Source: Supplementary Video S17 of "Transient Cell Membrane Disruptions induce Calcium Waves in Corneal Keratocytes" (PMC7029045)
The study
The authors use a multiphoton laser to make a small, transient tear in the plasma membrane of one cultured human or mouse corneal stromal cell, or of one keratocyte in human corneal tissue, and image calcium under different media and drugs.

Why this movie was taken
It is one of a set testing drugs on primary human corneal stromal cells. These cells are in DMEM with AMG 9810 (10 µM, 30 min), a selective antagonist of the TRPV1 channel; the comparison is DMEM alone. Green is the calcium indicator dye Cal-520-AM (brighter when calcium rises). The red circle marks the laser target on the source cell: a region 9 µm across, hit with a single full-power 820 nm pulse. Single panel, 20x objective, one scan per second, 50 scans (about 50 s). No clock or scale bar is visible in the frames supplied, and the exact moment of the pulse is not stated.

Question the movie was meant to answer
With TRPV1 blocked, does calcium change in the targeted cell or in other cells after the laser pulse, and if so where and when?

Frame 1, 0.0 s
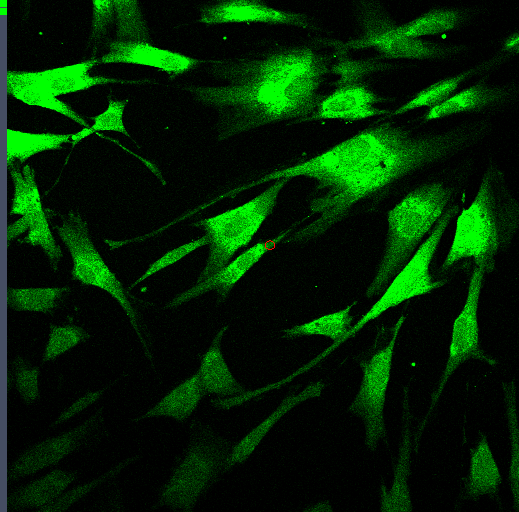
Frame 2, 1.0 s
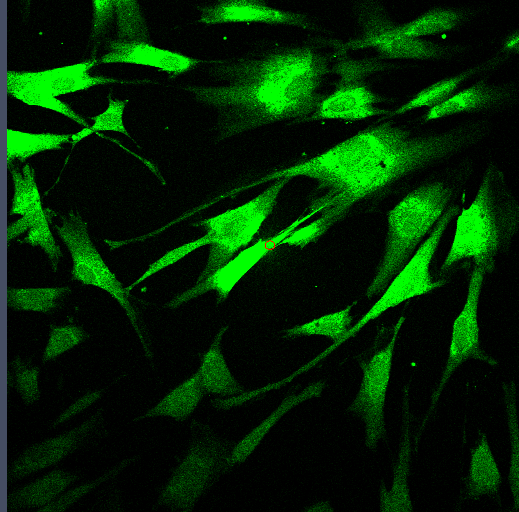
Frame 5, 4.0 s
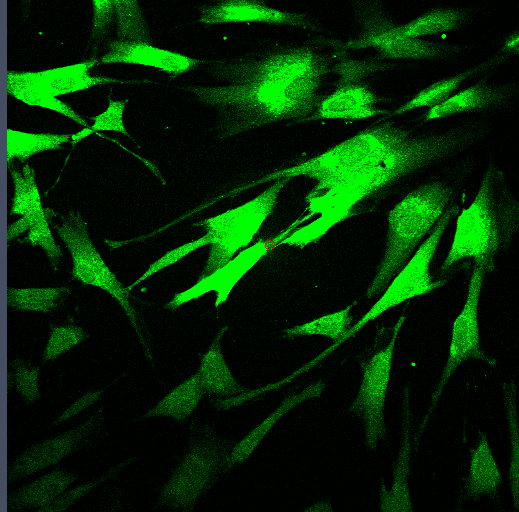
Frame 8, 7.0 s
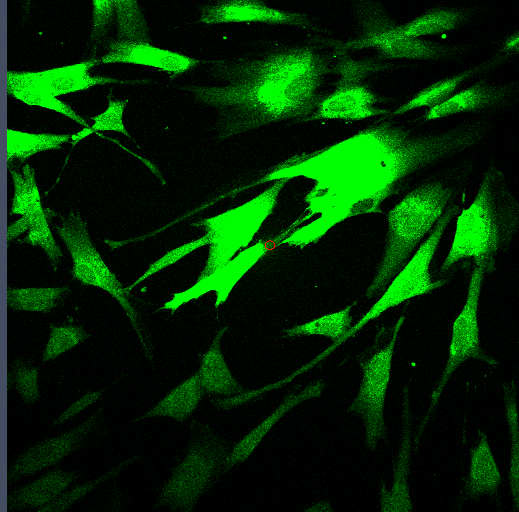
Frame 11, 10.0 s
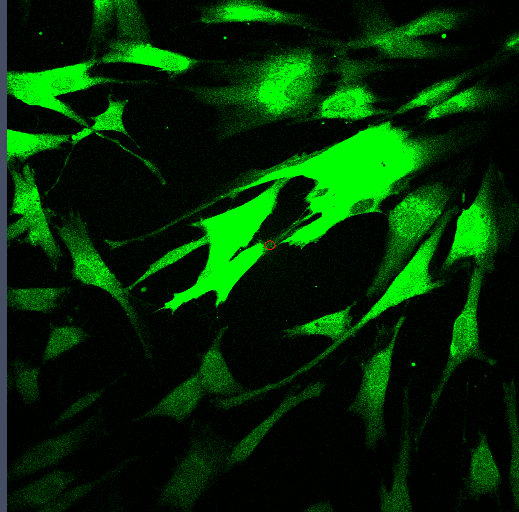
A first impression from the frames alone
A remote slender cell steps up within 1 s, about 20 s before other cells at similar distance. Seen: its Cal-520 signal rises by roughly a third along most of its length by 1 s and then holds, with no travelling front. Other cells 90-130 µm from the target wait until 19-24 s. Known: a small molecule such as ATP needs several seconds or more to diffuse about 100 µm, so diffusion in the medium cannot easily explain this onset. Inference: the slender element may be a process of a cell already hit, or it may be electrically coupled so that wound depolarisation opens voltage-gated calcium channels along its whole length. The polygonal cell between it and the wound fills only slowly, so simple relay of calcium through that cell fits poorly.

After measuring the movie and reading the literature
Some distant cells brighten within one second
After a laser tears one corneal cell, the calcium dye in a few selected cells (1 of 7 cells or cell regions measured in this movie, 2 of 7 in the untreated control movie) is already brighter by the next one-second scan, about 50-200 µm away and with no travelling front visible, while other cells at similar distance do not change; the cause is untested.

What was not tested comes first. No voltage, calcium-free condition, channel block or contact tracing was available, and there is one movie per drug. What follows establishes an event, not its cause.

The first reader's observation is correct. After the pulse, a slender cell beyond the polygonal neighbour brightens from 107 to 145 by the next scan, about 36%, stays near 150 for ten scans and drifts to 116 by the end. The jump is about 19 times the usual scan-to-scan variation. Every segment from about 50 to 120 µm rises with no visible front. Far cells do not change (1.011, SD 0.056) and nothing moves measurably.

The contrast drawn by the reader is too sharp. Of seven boxes measured in this movie one steps clearly; three more give weak or possibly contaminated rises and three are near baseline. The polygonal cell also makes a small immediate step before its slow fill.

It repeats clearly in 2 of 5 other movies. In untreated DMEM (S15), 2 of 7 boxed cells step strongly, one weakly, and four at 120-210 px do not; the farther responder averages about 200 µm from the wound. In S19 (18α-GA) many thin processes step. S16 is weak, and S18 and S20 show nothing clear outside the source area. Noise alone gives up to 5.6% of blocks in S20, so the block count does not support S17 or S16 by itself.

Simple diffusion from the wound is too slow for S15 (inference), and silent cells argue against a uniform optical or pressure effect. A fast signal between contacting cells, such as depolarisation, fits best at about 40%. Three results go against it: the step persists in 18α-GA, it is missing with apyrase, and the slender cell does not respond more in its dim pixels than in its bright ones, although S15 cells do. S15's large cell also creeps upward after the step. A hidden process reaching the wound is a serious rival in S17, because a flap 19 px from the target has the same time course. Mechanical stimulation is another.

The paper's text, where read, does not describe this step. One of five traces in Fig. 1b suggests an early plateau; Fig. 7 shows only stills and totals. The nearest work opened is a review of depolarisation-driven ultrafast waves in smooth muscle. What is left as new is the selective early step in corneal stromal cells. Calcium-free movies and fast voltage imaging would be the next tests.

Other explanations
1. The slender cell has a hidden process at or under the wound and was itself hit (about 30% for S17, 20% overall). For: a flap at (251,237), 19 px from target, has the same step, hold and decline (92, 145, 149, 99). Against: the source itself fills with a visible front over f2-f8; the slender cell shows none.
2. Shock, cavitation or tugging opening stretch-activated channels (about 20%). For: immediate; thin margins respond in S15; needs no gap junctions, so fits S19. Against: 4 of 7 S15 cells silent, no measurable displacement; sub-pixel or microsecond motion cannot be seen.
3. Diffusing or relayed messenger such as ATP (about 10%). For: no step in S20 with apyrase. Against: too slow from the wound in S15; fast local relay not excluded.
4. Gain change, haze or focus jump (about 10%). Against: far S17 blocks 1.011, +1 background level, no shift. For: S15, S16 and S19 have small f1-f2 rises even at 250-400 px (medians 1.019, 1.040, 1.026), far below the steps reported; a local focus change cannot be excluded.
5. Slender element is part of the polygonal soma (low): sharp border, about 150 against 255, and different kinetics.

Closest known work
Nearest opened: PMC12153901 (review, keyword passages). It describes smooth-muscle calcium waves of about 15 mm/s after local mechanical or KCl stimulation, by depolarisation, blocked by gap-junction or voltage-operated channel block, and says little is known for non-excitable cells. Same: near-immediate remote rise. Differs: excitable cells, mechanism tested.
PMC3629559 (keyword passages): Drosophila laser wound, immediate epidermal calcium wave needing innexin. Differs: visible spreading wave, epithelium.
Not opened, search openings only: PMC4978975, probably the closest primary result, ultrafast smooth-muscle calcium wave with measured depolarisation; PMC5640625, two-phase astrocyte wave; PMC10673841, deformed neuron excites untouched neighbours; PMC7928400 and PMC8058710, laser shockwave or bubble calcium rises.
Left as new: a selective remote step by the next 1 s scan in corneal stromal fibroblasts. The search was limited to open papers.

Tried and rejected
Whole-field gain change in S17 (far blocks 1.011). Drift or widening. Haze: background below the wound 4.4 to 10.1, beside the slender cell about +1. Hidden front: none in line profiles at 1 s sampling. Display saturation: 1-5% in the ROI. Tracing the slender cell under the polygonal cell: inconclusive, soma saturates. Relay from the slender tip into the left cell: not supported; that cell's other thin branch rises first (11 to 21 by f19, against f24-28 beside the tip). Uniform effect of the pulse: 4 of 7 S15 cells silent. Searches 25, 26, 30-33, 35, 36, 39 found no report of it in corneal stromal cells.

